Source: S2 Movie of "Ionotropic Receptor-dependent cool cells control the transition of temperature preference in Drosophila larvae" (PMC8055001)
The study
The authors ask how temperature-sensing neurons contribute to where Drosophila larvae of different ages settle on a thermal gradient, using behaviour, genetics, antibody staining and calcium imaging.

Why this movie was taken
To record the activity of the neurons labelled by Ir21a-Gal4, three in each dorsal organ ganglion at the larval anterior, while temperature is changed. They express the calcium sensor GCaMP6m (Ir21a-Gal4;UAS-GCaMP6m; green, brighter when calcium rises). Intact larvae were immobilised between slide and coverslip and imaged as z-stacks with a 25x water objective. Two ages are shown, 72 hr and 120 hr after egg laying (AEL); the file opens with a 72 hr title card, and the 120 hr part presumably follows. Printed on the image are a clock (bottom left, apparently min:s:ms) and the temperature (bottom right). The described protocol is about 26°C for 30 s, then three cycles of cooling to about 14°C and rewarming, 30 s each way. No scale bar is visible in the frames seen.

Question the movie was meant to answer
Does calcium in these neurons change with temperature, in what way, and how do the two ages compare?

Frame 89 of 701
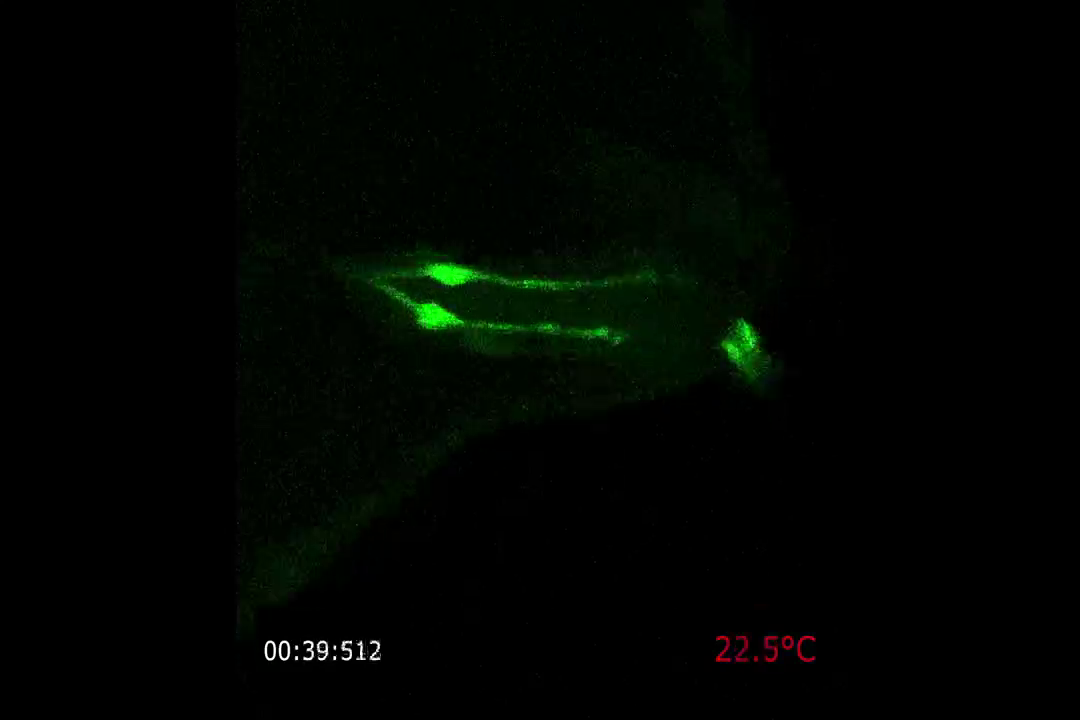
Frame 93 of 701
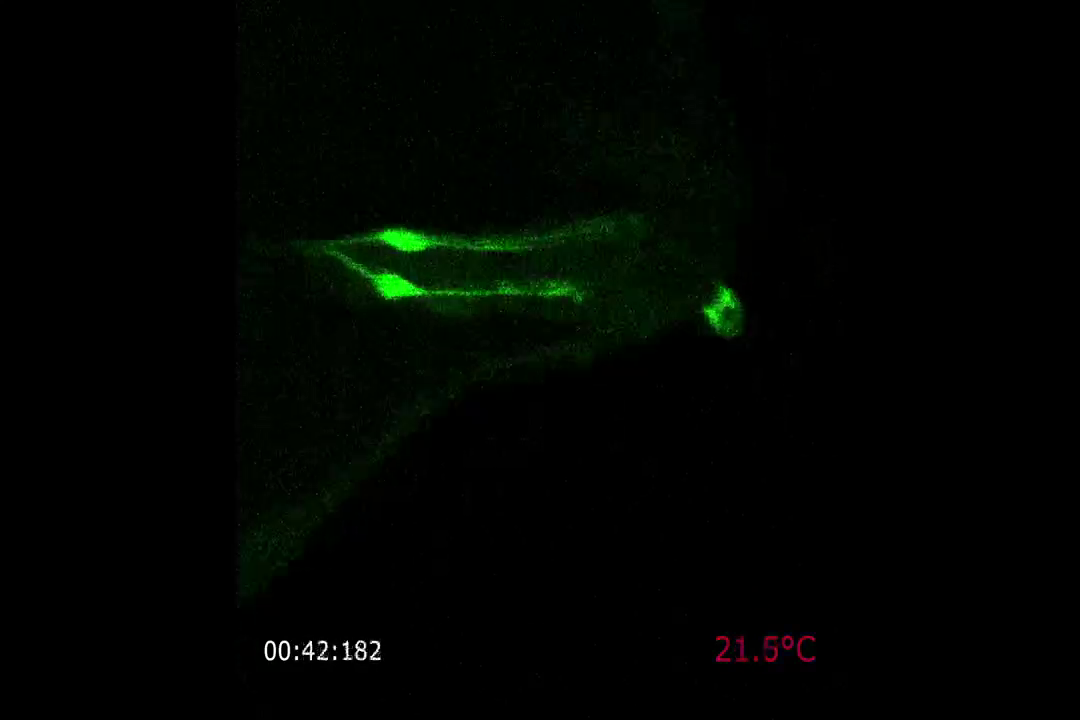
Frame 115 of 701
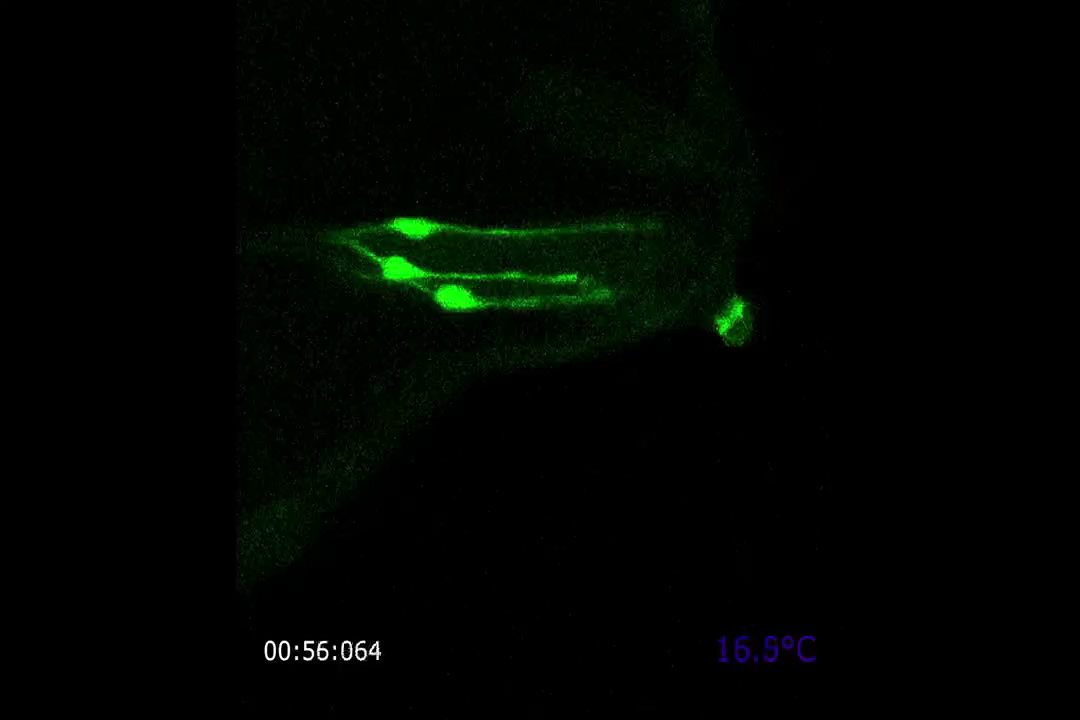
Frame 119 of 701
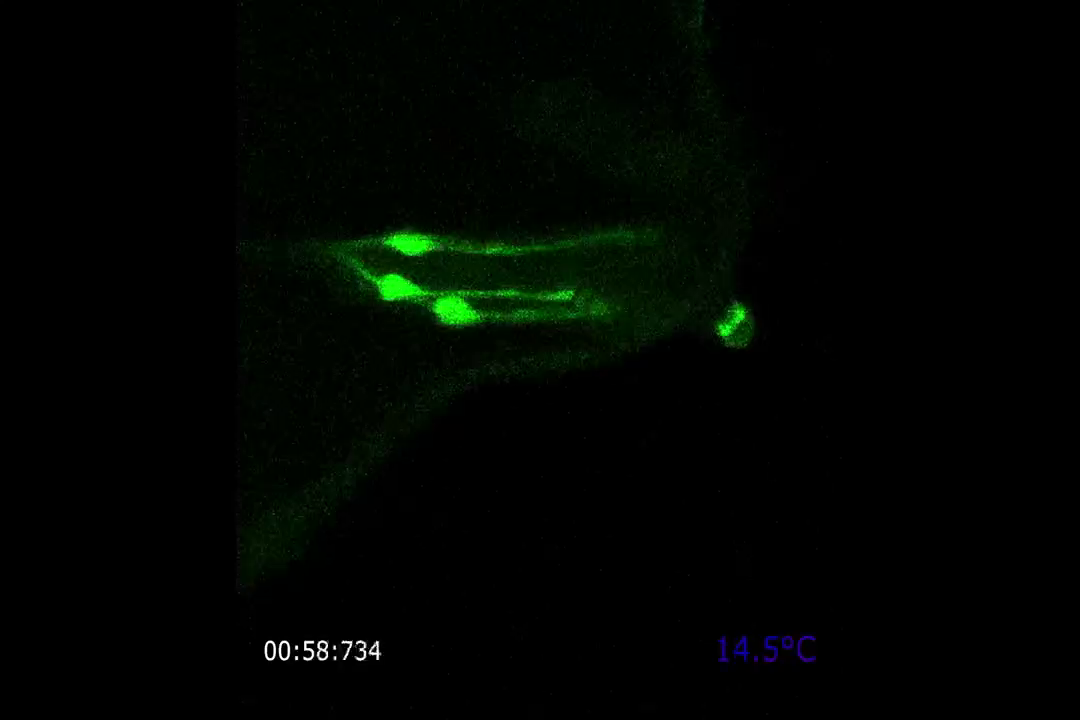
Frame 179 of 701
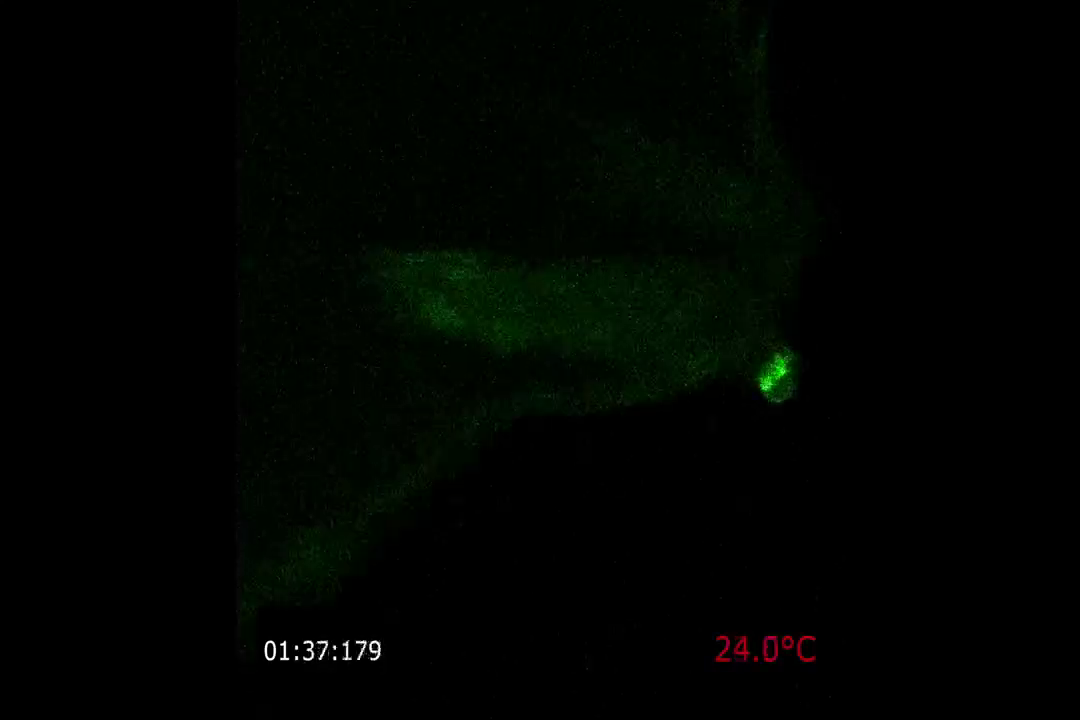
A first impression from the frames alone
Cooling onset becomes later and colder with each cycle, even when timed against a non-neuronal marker of ramp reversal. Seen: two cells are bright at 24.5°C in the first cooling (frame 81). They are dark at 24.0 and 23.5°C in the second (179, 181) and only beginning to light at 21.5°C in the third (281). The tip structure switches to its bright state around each reversal to cooling: in the notes by 29.4 s in cycle one, and already at 2:29.5 in cycle three while the display still reads 26.0°C (261). The gap from tip brightening to neuronal onset therefore grows from about 3 s to about 13 s. If the tip change is a focal shift driven by the stage, it marks the true reversal, so a drifting thermometer offset explains the delay less well. Inference: the cells carry a memory of the preceding cold and warming, through adaptation, suppression by warming, or both. The 120 hr larva shows a similar drift (about 25.5, 23.5, 20.5°C).

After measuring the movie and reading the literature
Some cool sensors respond later after repeated cooling
In two fly larvae cooled three times, the two rear cool-sensing neurons lit up later and at colder readings each time; the first delay spared the third neuron and so looks cellular, but the second hit all three alike and could be instrument drift.

What would settle the cause, changing the warm hold or measuring tissue temperature, cannot be done from this file, and there are only two larvae. Within that limit the observation holds. All 4 rear cells start later and colder in each successive cooling.

In the 72 hr larva the rear cells switch on at 25.2, 22.8 and 21.2°C, and 4.5, 10.4 and 14.0 s after the tip structure brightens. Volumes come about every 2.5 s, but the shifts exceed that, and a threshold relative to each cycle's resting level agrees. Focus is not the cause: in the third cooling the cells go from invisible to bright while tip, body glow and position stay almost steady. At 120 hr the rear cells start at about 26, 23.5 and 20.5°C.

The tip cannot rule out thermometer drift, because it marks when the ramp reverses and not how warm the tissue is. The front cell is a better control. At 72 hr it starts at 20.2, 20.6 and 19.2°C, and it is faintly visible beforehand, so it was silent and not out of view. At 120 hr it starts at about 22.5-23, 23.5 and 20°C. Thus 0 of 2 front cells shift colder from cycle one to two, while 4 of 4 rear cells do. An offset shared by the ganglion cannot do that, and a modelled lag of up to 12 s did not. From cycle two to three, however, all cells shift together, and at 72 hr so does switch-off. That step could be drift, run-down or more adaptation.

So the first delay is probably a history effect in the rear cells, which resemble the A-type cells of later work; "a memory growing each cycle" is not shown. Mechanism is untested. At 72 hr the rear cells' resting signal halves after one cycle, but at 120 hr it does not, which speaks against resting calcium as a general cause. The first cooling also starts from a hold and the others from a ramp.

The source paper does not discuss this. Fig 3C pools cells over two cycles and shows a later second rise at 120 hr, but no clear delay in the start of the 72 hr mean, so this larva may not be typical. The third cycle is not plotted. The nearest paper I opened describes fast A-type and slower B-type cells, with onsets near 32 and 26°C from a 33°C start. Dependence on starting temperature is expected of adapting sensors. What I did not find in print is the shrinking A-to-B gap, but two key papers could not be opened.

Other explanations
(a) Probe offset drift: the tip marks when the ramp reverses, not absolute temperature, so the first reader's argument does not exclude it. The front cells speak against it for cycle 1 to 2; it fits cycle 2 to 3, where onsets of all cells, and at 72 hr offsets too, move colder. About 20-25% as main cause overall.
(b) Common thermal lag: modelled at 72 hr only, tau 0-12 s; the rear-front difference stays about 1.8-2.5°C. Under 10% alone. Not modelled at 120 hr (timing too coarse).
(c) Focus or motion: tip and body glow do switch with ramp direction, so focal shift is real, and the larva moves at 39-45 s just before the front cell lights. But the front cell stays faintly visible and dark for two volumes after that move, and rear onset in cycle 3 occurs with steady references. Under 5% at 72 hr; less well excluded at 120 hr.
(d) Bleaching or run-down: haze 22 to 19 and body glow near stable; relative thresholds give the same shift. Cannot explain a rear-only shift; may add to cycle 2 to 3.
(e) GCaMP6m: slow decay would raise, not lower, the pre-onset level; nonlinear reporting of a deeper trough is not excluded at 72 hr, but at 120 hr no deeper trough is seen before cycle 2.

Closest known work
Nearest opened: PMC11459462, same laboratory: two A-type and one front B-type DOCC; A-type typically faster; in ramps from 33°C they activate near 32 and 26°C (citing Klein 2015). Same: two early rear cells, one late front cell. Left as new: the rear-to-front gap shrinks after one cold and rewarm cycle (12.7 to 5.2 s; about 8 s to none), because only the rear cells shift. Its thresholds, higher than here, suggest A-type onset depends on starting temperature, so the effect is in kind expected.
PMC9701816 (opened): same three-cycle protocol; time to 50% in the first cycle only.
PMC10641456 (opened): sine cycles; averages neurons and both peaks.
PMC4851551 (opened): DOCCs rise on cooling, fall on warming.
Tried, not in the open collection, not read: Klein 2015 PMC4299240, Hernandez-Nunez 2021 PMC8397275, Budelli 2019 PMC6709853. The first two may already describe this adaptation.

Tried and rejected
Defocus as cause of the dark frames. Front cell out of view before it fires in cycle 1 (faintly visible). Frames 179 and 181 as two observations (one volume). Whole-field bleaching. Common lag, tau 0-12 s, 72 hr. Tip as proof against probe offset (timing is not temperature). Fall in resting calcium as a general cause (absent at 120 hr). Peak amplitudes by cycle (saturated at 72 hr). S1 Movie as control (not relevant). Searches for published cycle-dependent DOCC onset found none.

